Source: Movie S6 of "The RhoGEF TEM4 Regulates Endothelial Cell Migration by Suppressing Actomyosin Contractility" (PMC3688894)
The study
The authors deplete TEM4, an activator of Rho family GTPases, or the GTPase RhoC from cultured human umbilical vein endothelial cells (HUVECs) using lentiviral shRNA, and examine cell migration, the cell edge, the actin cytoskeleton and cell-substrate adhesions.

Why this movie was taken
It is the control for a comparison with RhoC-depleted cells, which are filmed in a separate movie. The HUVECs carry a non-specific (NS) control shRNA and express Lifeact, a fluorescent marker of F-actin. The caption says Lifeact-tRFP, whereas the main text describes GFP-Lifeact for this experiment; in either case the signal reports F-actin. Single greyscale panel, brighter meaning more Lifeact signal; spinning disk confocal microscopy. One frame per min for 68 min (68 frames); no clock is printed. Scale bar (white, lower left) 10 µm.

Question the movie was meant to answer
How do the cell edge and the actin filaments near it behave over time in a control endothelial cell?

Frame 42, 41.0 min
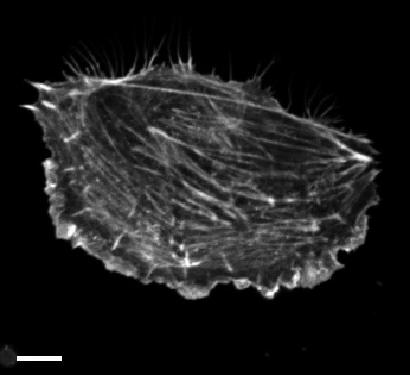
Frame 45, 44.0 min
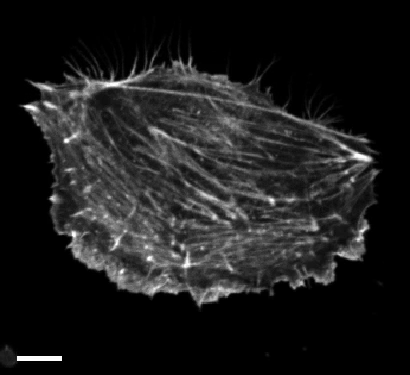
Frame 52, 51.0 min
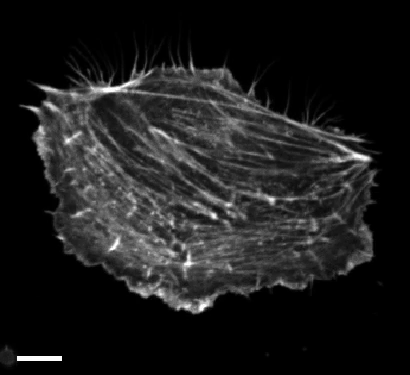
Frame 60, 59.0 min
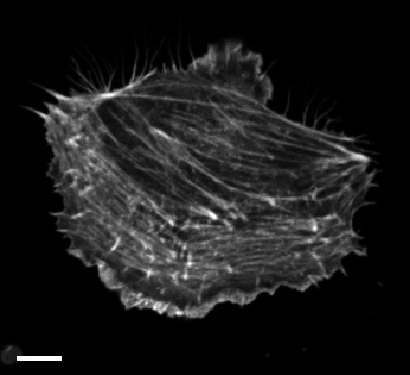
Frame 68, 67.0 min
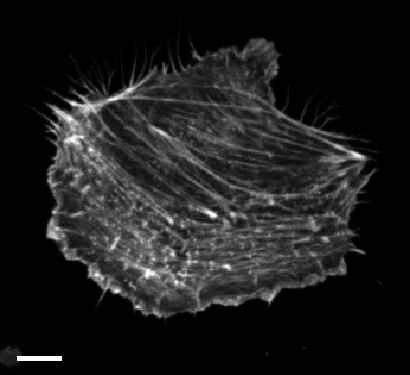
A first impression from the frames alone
A lamellipodium erupts outside a persisting rear cable and goes beyond the cell's starting outline. Seen: the membrane veil outside the rear cable throws out a lobe from about 53 min that broadens by 59 min and is still present at 67 min. Compared with 0 min, the lobe appears to extend several micrometres past the original rear edge, so it does more than refill ground that the cable vacated. A thin actin chord remains inside it. Known: rear cables rich in RhoA and myosin are usually thought to suppress Rac-driven protrusion. Inference: protrusive signalling may have escaped contractile control locally, or the cell may be starting to repolarise. Several earlier veils, at about 5-13 and 23-32 min, appeared along the same stretch, so it may be a recurrent weak point.

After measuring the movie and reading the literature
Control cell pushes a new lobe out backwards
Near the end of this film a control blood-vessel cell that had been creeping one way throws a sheet of new membrane out of its back edge, onto ground it had not covered earlier in the film; this was seen in one cell, and its cause is unknown.

This control endothelial cell creeps downwards for most of an hour while its upper, rear edge is drawn in behind a bright actin cable. At about 52-53 min part of that rear edge turns round. A ribbed Lifeact-positive sheet pushes outward at up to 1.2 µm/min, broadens, ruffles, partly folds back, then pushes out again before the film ends.

The first reader's observation holds, for one lobe in one cell. The lobe occupies 27 µm² outside the time-zero outline at frame 57, dips from 49 to 34 µm², and reaches 76 µm² in the last frame, up to 7.5 µm out. Drift is below 0.5 µm. About 39-49 µm² lies on ground with no cell or fibre signal in the first 52 frames, so it does more than refill vacated ground. Adhesion is not shown; the margin ruffles and parts are dim. The '5-13 min veil' is mainly a gap left by the inward-moving cable; only the veil at about 20-32 min was a genuine earlier protrusion.

The interpretation fares less well. Rac, Rho, myosin and adhesions are not visible, so escape from contractile control cannot be tested. The cable is thinner and split where the lobe appears, and compared with the segment to its right this looked like a local weak point. A comparison of the whole cable went against that: a stretch to the left thinned as much, 6.3 to 3.8, without any lobe; the summed strands in the lobe stretch fell only 6.4 to 5.8; and the column-by-column relation is within chance. Thinning is therefore not sufficient, and any causal part is unproven. Repolarisation is undecided: the front slowed in the last minutes, but the film ends.

Trailing-side or tail protrusions appear in 3 of 4 other movies in the broad sense: RhoC- and TEM4-depleted cells (one each) and two control cells followed in bright field. The other control Lifeact cell shows none in 34 min. The authors print this lobe in Fig. 4A at 56 and 68 min but mark only the front and describe controls as directional.

Transient lamellipodia in all directions, some taking the lead, are established, and rear protrusions that redirect cells follow Cdc42 loss in keratinocytes. This is a well-measured but ordinary case. Its use is as a caution that the control cell shown for directional protrusion also starts a protrusion at its back.

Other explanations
1. Refilling vacated ground or following retraction fibres only: about 10%. Against: 39-49 µm² had no earlier signal; drift below 0.5 µm. For: the right-hand edge abuts fibres; ground history before the film is unknown.
2. Lifted fold or dorsal ruffle rather than adherent sheet: about 10-15%. For: bright folded or blurred margin in frames 59-62, area dip 49 to 34 µm², dim parts lost at threshold 25. Against: the sheet stays in the plane for about 14 min and widens. Adhesion untested.
3. Bleb: under 5%; flat, ribbed, Lifeact-positive from the start.
4. Local cable failure as cause: about 25%. For: the earlier fall precedes the lobe and the right segment does not share it. Against: the left stretch falls as far without a lobe, strand sum barely falls, and the column correlation is not significant.
5. Seesaw between cable contraction and veil growth: not established; zero-lag r=-0.31 is matched by a third of shifts.
6. Escape of Rac signalling from RhoA/myosin control: untestable here.
7. Drift, bleaching, contact or display artefact: unlikely; brightness stable, drift small, no neighbour visible.

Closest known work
Nearest: PMC10881163 (Patwardhan 2023, opened at passages): Cdc42-depleted keratinocytes frequently protrude at the trailing edge, often changing direction. Same: ectopic rear protrusion. Differs: depletion, keratinocytes.
PMC3914813 (Zimmermann & Falcke 2014, opened at passages): lamellipodia appear and retract in all directions, a lasting one can take the lead; modelled from nucleation off filaments parallel to the edge. Differs: model, epithelial data.
PMC3688894 (source, opened): bundles persist while membrane re-protrudes, in RhoC-depleted cells; here a control.
PMC7380942 (opened at passages): rear RhoA/Rac1 state interrupted by a wave from the front; possible signalling basis, untested here.
PMC4320108 (Breslin 2015, opened at passages): local lamellipodia in confluent HUVEC, nearly abolished by blebbistatin although stress fibres remain; cautions against equating low myosin with protrusion.
What is left as new: only a measured instance in one control HUVEC, used in print as the example of directional protrusion.

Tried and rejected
Local cable weak point as predictor of the lobe's place: my first comparison used only the right segment and looked specific; comparing all columns removed this. Seesaw between cable and veil: failed circular shifts, and the strong values at 4-8 min lag rest on two cycles. The 5-13 min veil as active precursor: edge not advancing. Tracking at x=220 locked onto an internal fibre in a check and was discarded; a check tracks from x=300 outwards, and its far-right columns are weak. Threshold 35 breaks the outline. Eight searches found no exact case, a weak negative.

